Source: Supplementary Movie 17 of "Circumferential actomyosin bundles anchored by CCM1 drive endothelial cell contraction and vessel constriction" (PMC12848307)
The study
The authors film the endothelial cells that line blood vessels in living, anaesthetised zebrafish embryos, mostly in the small intersegmental vessels of the trunk at 2 to 4 days post fertilisation, and ask how the actin cytoskeleton relates to cell shape and vessel size.

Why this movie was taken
It extends the work to a larger vessel bed, the caudal vein plexus. One channel is shown in inverted greyscale, so dark means more signal. It is taken to be an endothelial actin reporter; the paper mostly uses EGFP-UCHD, but the reporter, embryo age and any treatment are not stated for this movie. No mutant or drug is mentioned. Single panel. Green arrowheads were drawn by the authors; their meaning is not given. The clock runs from 00h00m to about 00h29m over 30 frames, about 1 min apart. Scale bar 20 µm.

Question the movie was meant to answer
How is actin arranged in the endothelial cells of this larger vessel, and does the arrangement change over about half an hour?

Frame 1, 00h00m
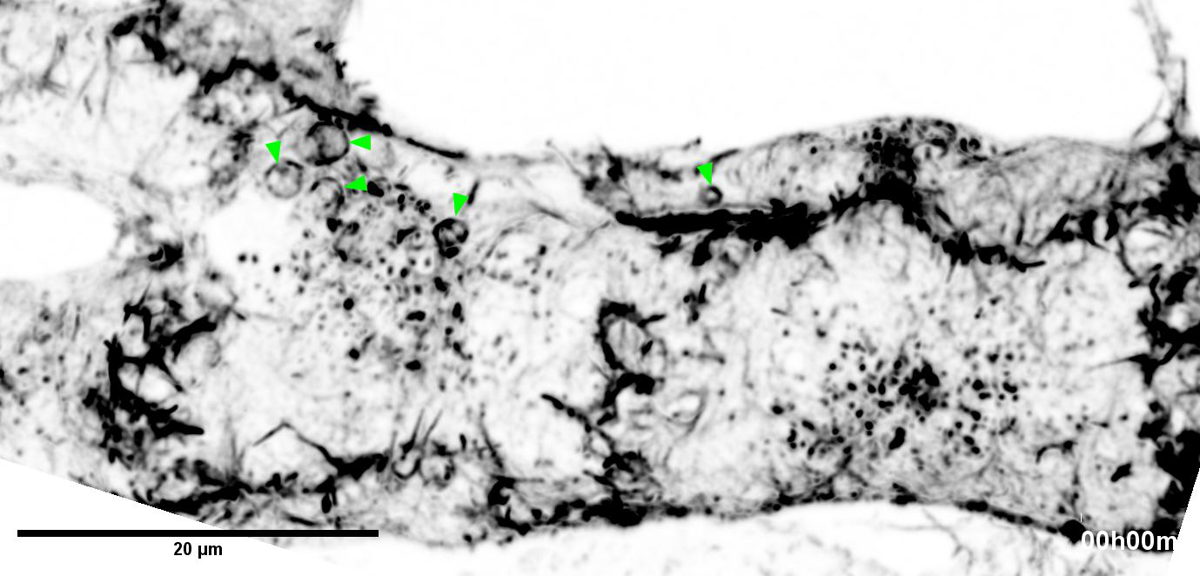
The endothelial cells of the caudal vein plexus form a network of wide, thin-walled venous channels in the tail, carrying slow blood under low pressure. Each flat cell is sealed to its neighbours by junctions anchored to actin, while a thin cortex under the membrane bears tension and resists stretch from blood pressure. In zebrafish embryos, endothelial cells of the caudal vein are also known scavengers that take up material from blood avidly (PMC9665412). The movie asks how they arrange actin across a broad wall, and whether that order holds for half an hour.

Here the presumed actin reporter shows several pools at once. The densest actin forms thick, jagged bands with short spurs, probably cell junctions, enclosing cells roughly 30 µm long in a channel about 20 µm wide. Inside these borders, a faint mesh of fine filaments covers the cell surface, without thick stress fibres, although more of its resolvable filaments run across the vessel than along it. Dense actin puncta cluster over parts of three cells; they could be endocytic patches, short protrusions seen end-on, or podosome-like adhesions. The arrowheads mark hollow actin rings about 1–2.5 µm across, which might be coats on large endocytic vesicles or rings in the cortex. One frame cannot separate these, but their lifetime and movement may.

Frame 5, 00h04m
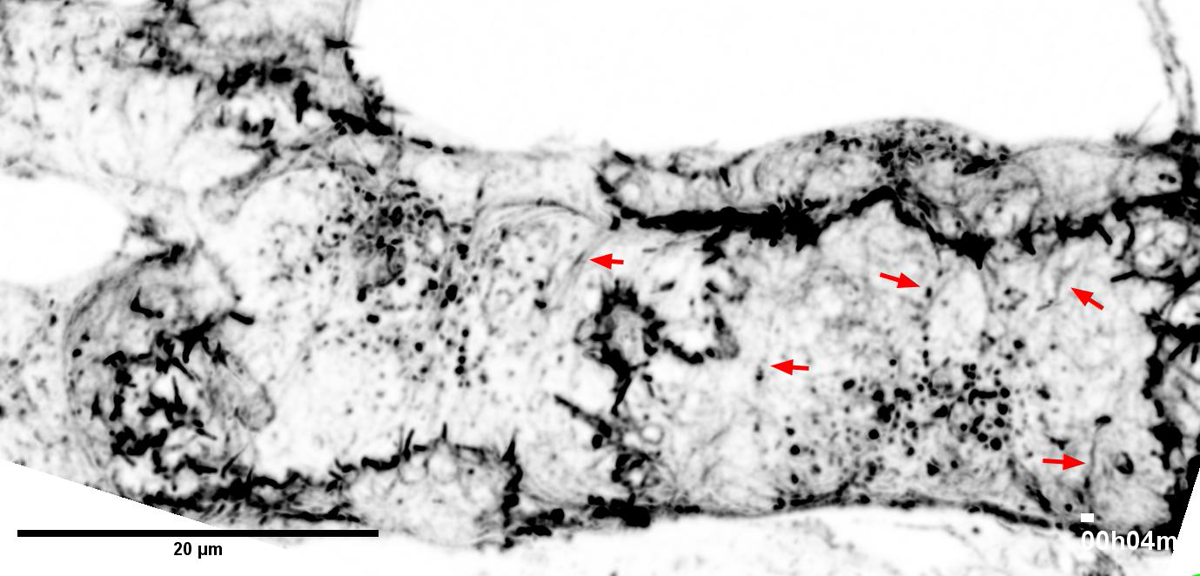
The endothelial cells rebuild their surface actin within minutes while the main borders hold their place. The rings marked at the start are mostly gone a minute later and others have formed nearby. One in the left-hand cell shrinks in place from about 2.3 to 1.4 µm between 2 and 3 min and is lost by 4 min. That brevity argues against stable adhesions; shrinkage fits actin closing around an internalised vesicle, or a contracting cortical ring, and without a cargo or membrane marker the two remain open.

Puncta keep the same territories in both cells, but their pattern changes from minute to minute, so probably assembly is confined locally while individual structures turn over.

The thick upper junctional band persists, yet the central border gains a side branch. At the left border, a thin, faint-edged lobe pushes several micrometres over the cell surface, probably a branched-actin lamella overlapping the neighbour.

The new arrows mark fine filaments that run mostly across the vessel: some descend from the upper band, one rises from the lower wall of the right-hand cell, and one arcs away from the band's left end. These are probably circumferential bundles, well placed to resist widening by blood pressure. In other work, an LPA6 agonist rapidly constricts this plexus and ROCK or myosin inhibitors disturb its form (PMC8564058), so contractile actin matters here.

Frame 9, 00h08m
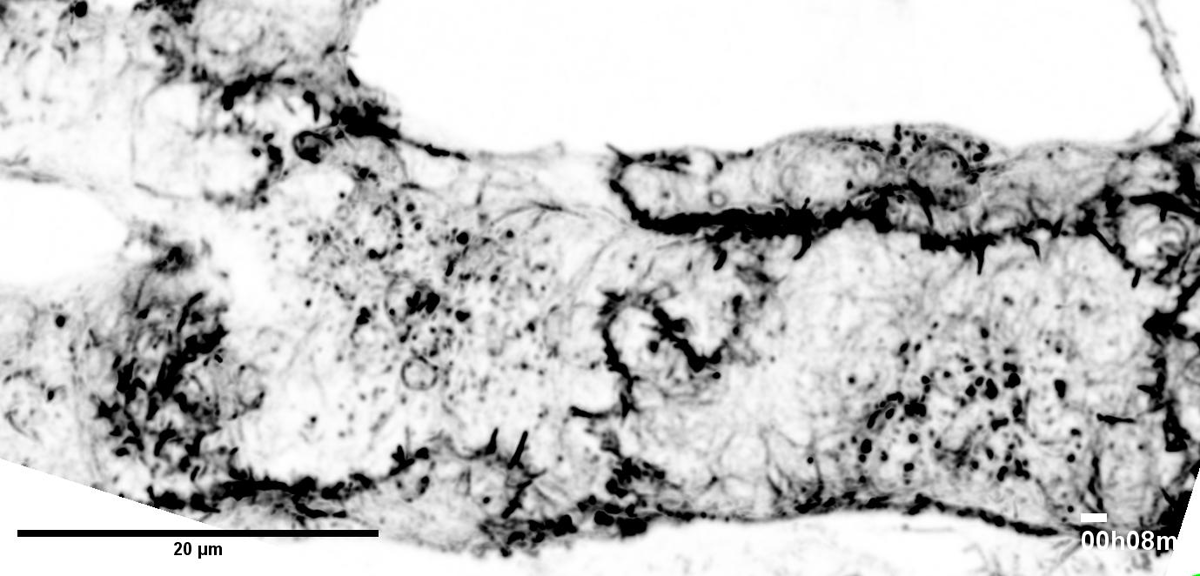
The endothelial cells keep building and dismantling actin rings, now over a wider range of sizes. By 5 min a dense ring about 4.5 µm across has appeared in the upper cell; it narrows slightly and fills to a disc at 6 min, blurs at 7 min and at 8 min is only a faint outline about 4 µm wide in the same place. That is large for an ordinary endocytic coat, so a macropinocytic cup or a contracting cortical ring is more likely, and the outline suggests that the membrane fold or pocket beneath survives when its actin thins. In the left-hand cell the rings marked at 5 min mostly dissolve within a minute, while another, about 2 µm wide, is faint at 7 min and denser at 8 min, probably by local actin assembly.

The arrowed fine cables last longer: the arc from the upper band's left end stays recognisable throughout, and so does a filament rising from the lower wall of the right-hand cell. They are probably more stable bundles running round the vessel, perhaps bearing tension.

Junctional actin also remodels. Separate spurs at the left border gather into a thicker band and the central side branch curls into a hook, while the lobe seen earlier stalls rather than advancing.

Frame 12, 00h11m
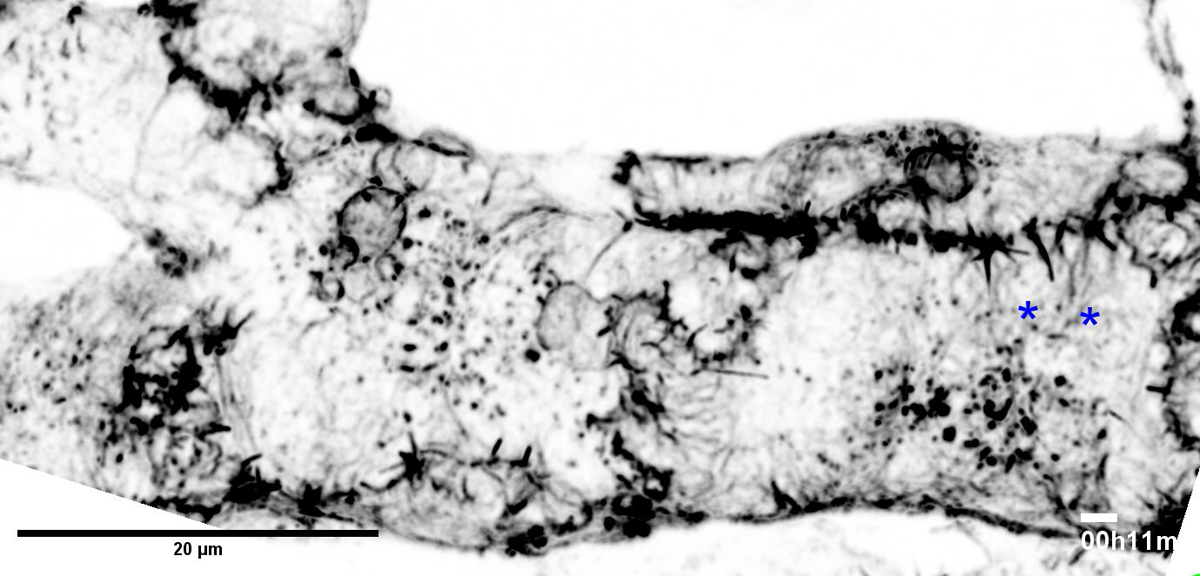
The endothelial cells assemble many actin rings faster than one-minute sampling can follow. In the left-hand cell a dense ring about 1.6 µm wide at 9 min is gone a minute later, when a compact disc about 1.2 µm wide stands elsewhere; by 11 min a new ring about 3.5 µm across, set with dense clumps, has formed where none stood at 10 min. The upper cell instead rebuilds a ring on the faint outline left at 8 min: it is dense again at 9 min, about 4.5 µm wide, and narrows to about 4 µm by 11. Actin there probably returned to a structure that had outlasted its first coat.

At the central border a thin, rounded lobe spreads about 3 µm onto the left-hand cell by 9 min and stays, while the hook breaks into loose mesh by 10 min. This probably reflects a shift from bundled to branched actin at an overlapping edge. In another zebrafish vessel, similar junction-based lamellipodia rise and fall with a median of about 6 min (PMC6119192).

The upper junctional band thins and a gap opens, yet its spurs lengthen to about 3 µm into the right-hand cell near the new asterisks, and finer filaments continue beyond them across the vessel. They are perhaps junction-anchored bundles under tension.

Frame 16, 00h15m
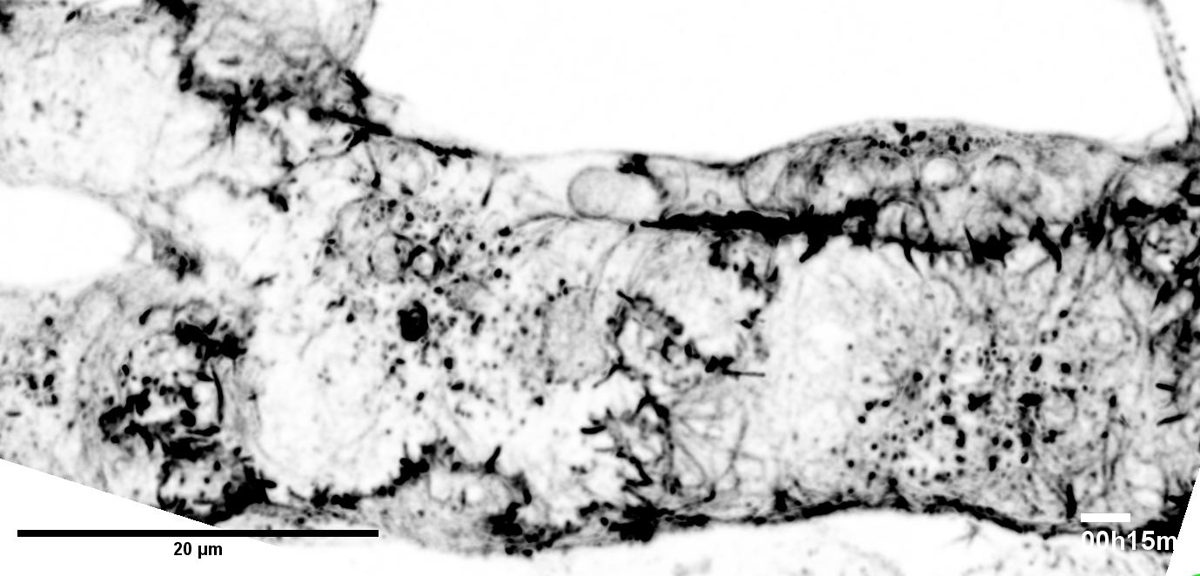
The endothelial cells assemble actin repeatedly at the same sites. In the left-hand cell the clump-studded ring is reduced to a faint disc by 12 min, and a similar ring, about 4 µm wide, stands in almost the same place at 13 min before fading again. The upper cell's ring narrows to about 3 µm by 13 min, loses its actin at 14 and leaves a smooth, pale disc about 2.5 µm wide at 15. A core that outlasts its ring suggests a large vesicle or membrane pocket coated in bursts, although fresh rings at a favoured site are possible.

The right-hand cell builds more filaments across the vessel. Below the upper band their summed length from 13 min is about half again its average over the first 12 min, while lengthwise filaments do not increase. Another, about 5 µm long, stands beside the central border from 13 to 15 min, and a thick stub forms on the lower wall by 15. These are probably circumferential bundles tied to junctions. The cell's puncta loosen at 12–13 min and gather again by 14.

The junctional gap closes by about 14 min, showing local repair of the actin band. Near the band's left end, a smooth, faintly filled lobe about 4 µm wide appears at 12 min and widens to about 5 µm, probably a lamella or bleb. The central lobe fades and returns, and a dense bar about 3 µm long forms along the left border.

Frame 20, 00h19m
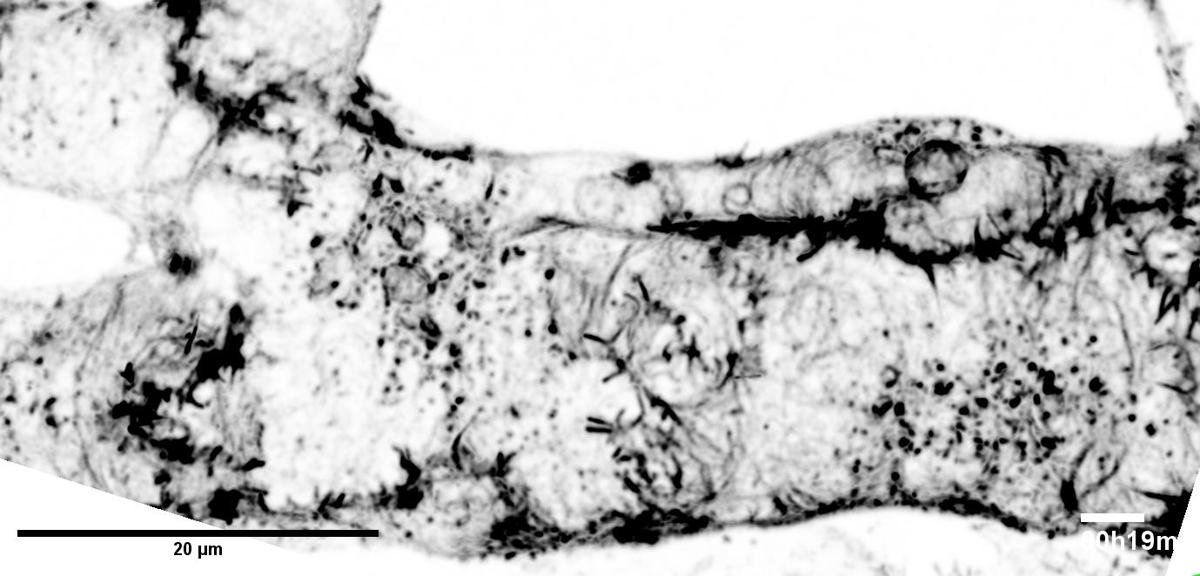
The endothelial cells continue to build actin rings, and recurrence at one site gains support. In the left-hand cell a dense disc about 1.5 µm wide at 15 min is missing at 16, a studded ring about 2 µm wide stands at nearly the same spot at 17, and it is gone by 18. In the upper cell no ring remains at 17, yet one about 3.5 µm across returns at 18 min where the earlier one stood and is much denser at 19 without clearly narrowing, so actin accumulates before any closure. Repeated actin bursts on one vesicle or pocket would explain both cells, though fresh rings at a favoured site would look alike.

The right-hand cell keeps its puncta in the same territory, without clear net spreading or gathering, and goes on adding filaments across the vessel. Several now run 5 µm or more down from the upper band, and the stub on the lower wall persists as a dense bundle about 2 µm tall with finer strands rising from it. Such bundles last several minutes, longer than most rings, which suits them to carry tension round the wall.

The smooth lobe near the upper band persists to 18 min, then largely loses its fill by 19, probably as a lamella or bleb retracts. The upper band holds, while the lower-left and central borders loosen into clumps and fine bundles, suggesting junctional actin remodels segment by segment.

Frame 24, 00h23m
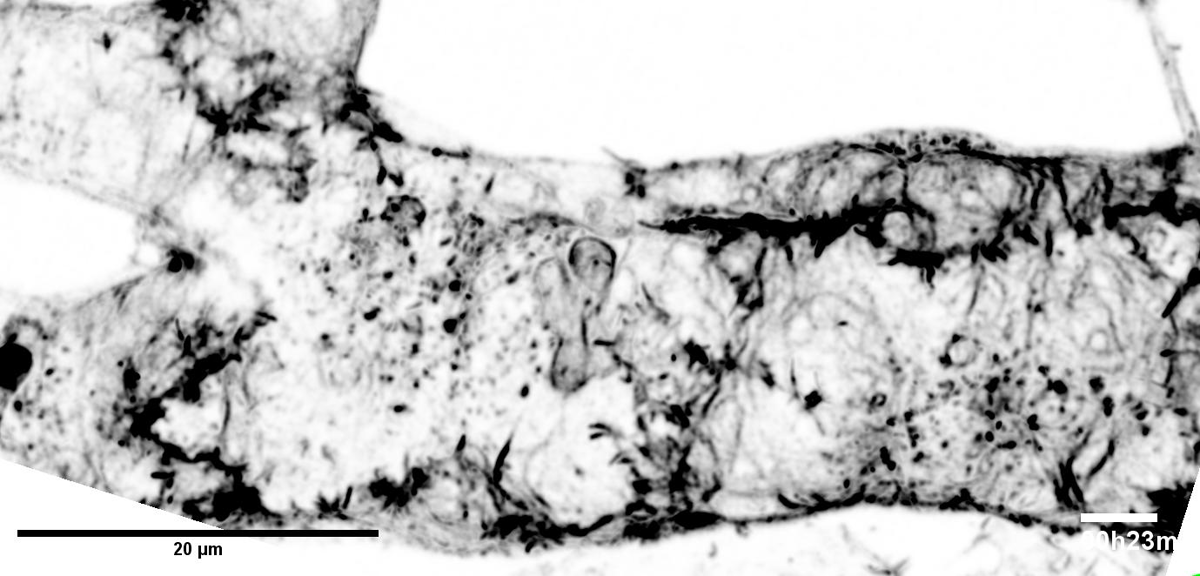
The upper endothelial cell completes the sequence begun earlier: its ring, already dense at 19 min, narrows from about 3.4 to 2.8 µm by 20–21 min, fades, and is lost by 23. Actin build-up followed by narrowing and disassembly fits a contracting cortical ring or a closing macropinocytic cup. The smooth lobe near the upper band shrinks too, to a faint ring about 2.5 µm wide at 21 min and 1.9 at 22, and is almost gone by 23, as a retracting bleb or closing pocket might.

The right-hand cell assembles a fresh ring, about 1.8 µm wide, at 23 min, while a smaller one, under 1 µm, holds its place from 21 to 23; its puncta scatter and thin out. Beside the central border, the left-hand cell forms faint lobes by 21 min that become a dumbbell about 8 µm long with a dense-rimmed head by 23, perhaps a folding ruffle or a large membrane pocket.

Bundles across the vessel strengthen in two cells. The right-hand cell's fine transverse filaments are most extensive at 20 min, and its bundle on the lower wall splits into thick strands about 3–4 µm long by 23. In the upper cell, the junctional band fragments toward its right end as a cable thickens along the vessel edge and joins transverse bundles. Actin is probably being redistributed from junction to cortex, although local turnover would look similar.

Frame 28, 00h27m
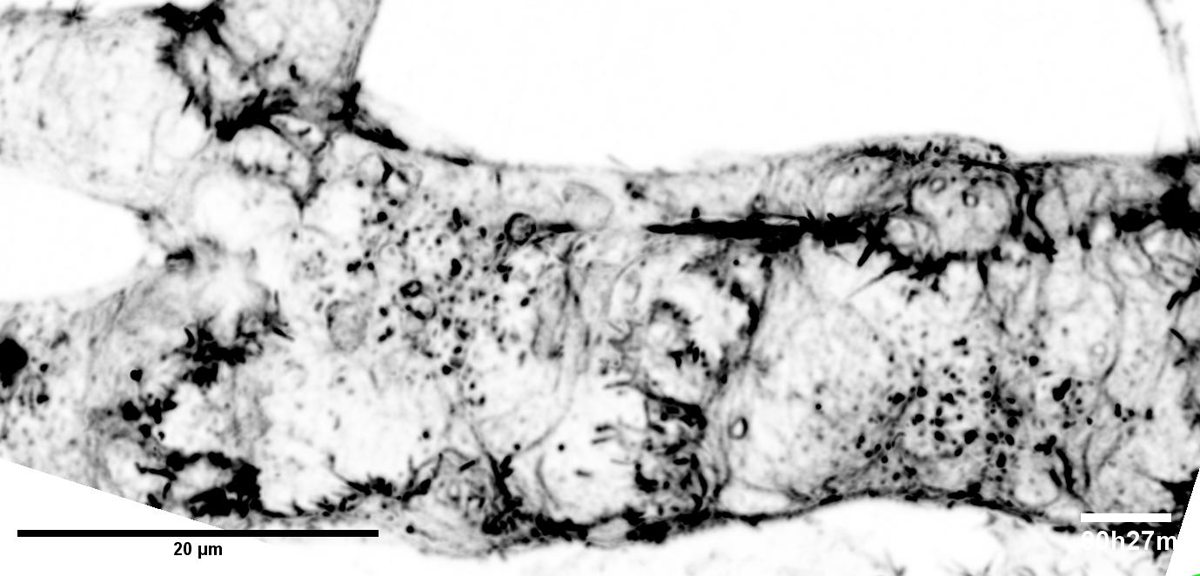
The right-hand endothelial cell gives the clearest sign yet that some small rings are actin coats on vesicles. A round pale spot about 1 µm wide is already there at 23 min with little actin around it. Actin starts to collect on it at 24, forms a dense ring about 0.9 µm wide at 25, thins at 26 and is almost gone by 27, while a slightly smaller pale centre remains. In cultured cells, new macropinosomes shed an actin coat as they are squeezed inward (PMC8590015); here cargo and direction are unknown. A second pale spot, beside the central border, is thinly rimmed at 26 min and a more clearly rimmed oval at 27. The 1.8 µm ring dissolves without a clear residue.

The left-hand cell forms a 1.7 µm ring at 26 min close to where its disc and studded ring stood at 15 and 17. Its dumbbell loses its dense rim by 24 and mostly disperses by 25, leaving streaks of filament, which fits a short-lived ruffle or collapsing pocket. The right-hand cell's puncta draw together again.

Along the right limb of the central border, separate clumps join by 27 min into a cable about 7 µm long running down from the upper band across the vessel, so a bundle can be assembled within about 3 min. The upper band survives and gains a segment to its left, while other central clumps bend into an arc.

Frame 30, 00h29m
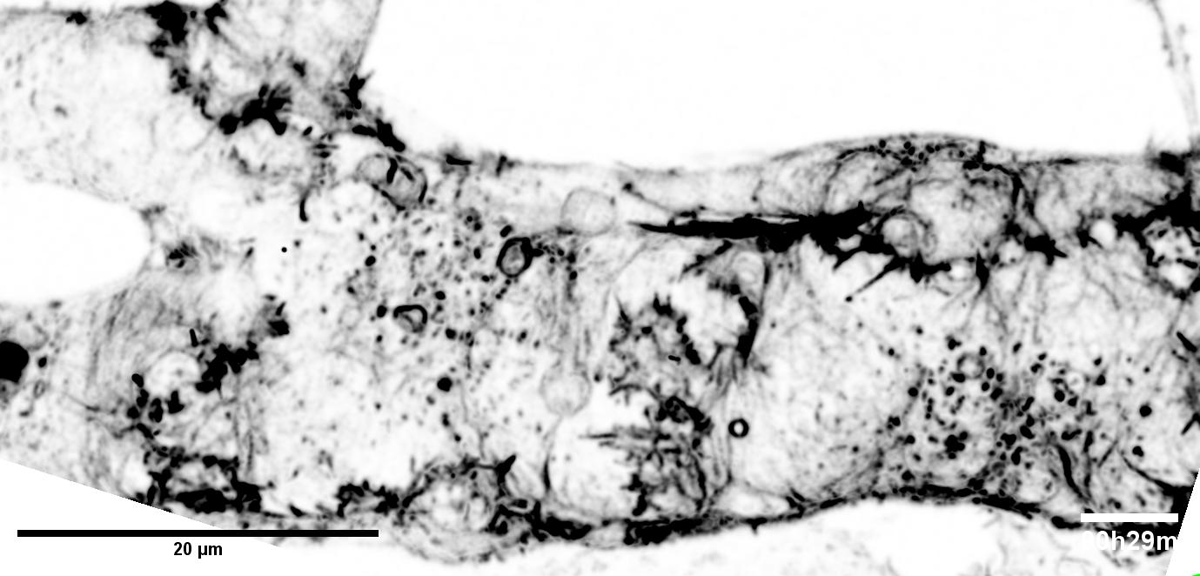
The endothelial cells are still in full turnover when the movie ends. In the left-hand cell, the 1.6 µm ring beside the upper band is lost by 28 min, and a thicker one, about 2 µm tall, stands roughly 1.5 µm away at 29. A second ring re-forms among the puncta at 29, within about 1 µm of those at 15, 17 and 26, probably at a favoured site. Beside the central border, the right-hand cell turns its thin oval into a round, dense ring about 1 µm wide that persists from 28 to 29 min without moving. With the pale spot seen there first, this again fits actin gathering on an existing vesicle.

Two smooth, actin-poor discs, 2.5–3 µm wide, could be blebs or vacuoles: one rounds up near the upper band where the earlier lobe stood, the other appears below a curtain of fine filaments.

The cable beside the central border thickens over about 4 µm by 28 min and holds at 29, while finer strands continue to the lower wall, so together they nearly span the vessel. The upper band loses its newly gained left segment but keeps its core, while the central border extends spikes up to about 4 µm. Over half an hour, then, the cells largely maintain their borders, vessel width stays near 20–22 µm, and actin within and between them is continually rebuilt, with transverse bundles outlasting most rings.

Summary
The endothelial cells of the caudal vein plexus form a thin wall, joined along jagged actin-rich borders that are probably junctions. A fine mesh, bundles running across the vessel, puncta and hollow rings occupy the surface between them. From 0 to 29 min the borders broadly keep their positions and the vessel stays about 20–22 µm wide, while actin within this layout turns over continually. Most rings, about 1–4.5 µm wide, last one to a few minutes, but some return to one place: the upper cell's ring is dense at 5–7 min, faint at 8, dense again at 9–13 as it narrows, a pale disc at 15, and dense once more at 19–20 before it is lost by 23. Transverse bundles last longer. In the right-hand cell they lengthen about 1.6-fold at 13–23 min over the first 12 min, while lengthwise filaments do not, and later subside partly. A bundle on the lower wall lasts from 15 min to the end, and a cable forms beside the central border by 27. Borders remodel by segment: the upper band opens and closes a gap by 14 min, while the central border changes from a hook at 8 min to spiky mesh at 29.

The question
The movie answers largely. Actin is arranged as dense border bands, fine mesh, puncta fields, rings and thin bundles that run mostly across the vessel, that is, circumferentially; they start at junctions or the vessel edge and are local, not an even array over every cell. The arrangement does change: rings are replaced, the central border is rebuilt, and transverse bundles grow in the right-hand cell (13–23 min), the upper cell (by 23) and beside the central border (by 27). The upper band's core and the puncta-rich regions remain. Because the width hardly changes, these bundles may hold diameter more than narrow it over this time. One vessel, without junction, membrane or myosin markers or a force test, cannot show that they set diameter or cell shape.

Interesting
First, two pale spots gain an actin coat (23–27 and 26–29 min), and the first then loses it, suggesting that actin briefly squeezes or moves a vesicle. I am moderately confident. Uptake is likelier than secretion, since exocytic rings in cultured endothelium last about 20 s (PMC13200706). Injected fluorescent dextran with a Rab5 or membrane marker would test it, and Arp2/3 inhibition would show whether branched actin builds the coat.

Second, rings recur near the same sites, in the upper cell (5–13 and 18–22 min) and the left-hand cell (11 and 13; 15, 17, 26 and 29 min). This could mean repeated bursts on one vesicle or pocket, or fresh rings at a favoured site. Confidence is moderate for the upper cell, where an outline or pale disc remains in some of the gaps, and low for the left; imaging every few seconds with a membrane marker could separate them.

Third, bundles across the vessel persist for several minutes or more while rings come and go, which suggests a slower, load-bearing pool anchored at junctions. Confidence in the orientation is good, but in the tension low. A myosin reporter and recoil after laser cutting would test it, and briefly reducing blood flow would show whether pressure drives the bundles. The same test would show whether the smooth, actin-poor lobes and discs near the upper band (12–22 and 26–29 min) are blebs at a weak cortex.

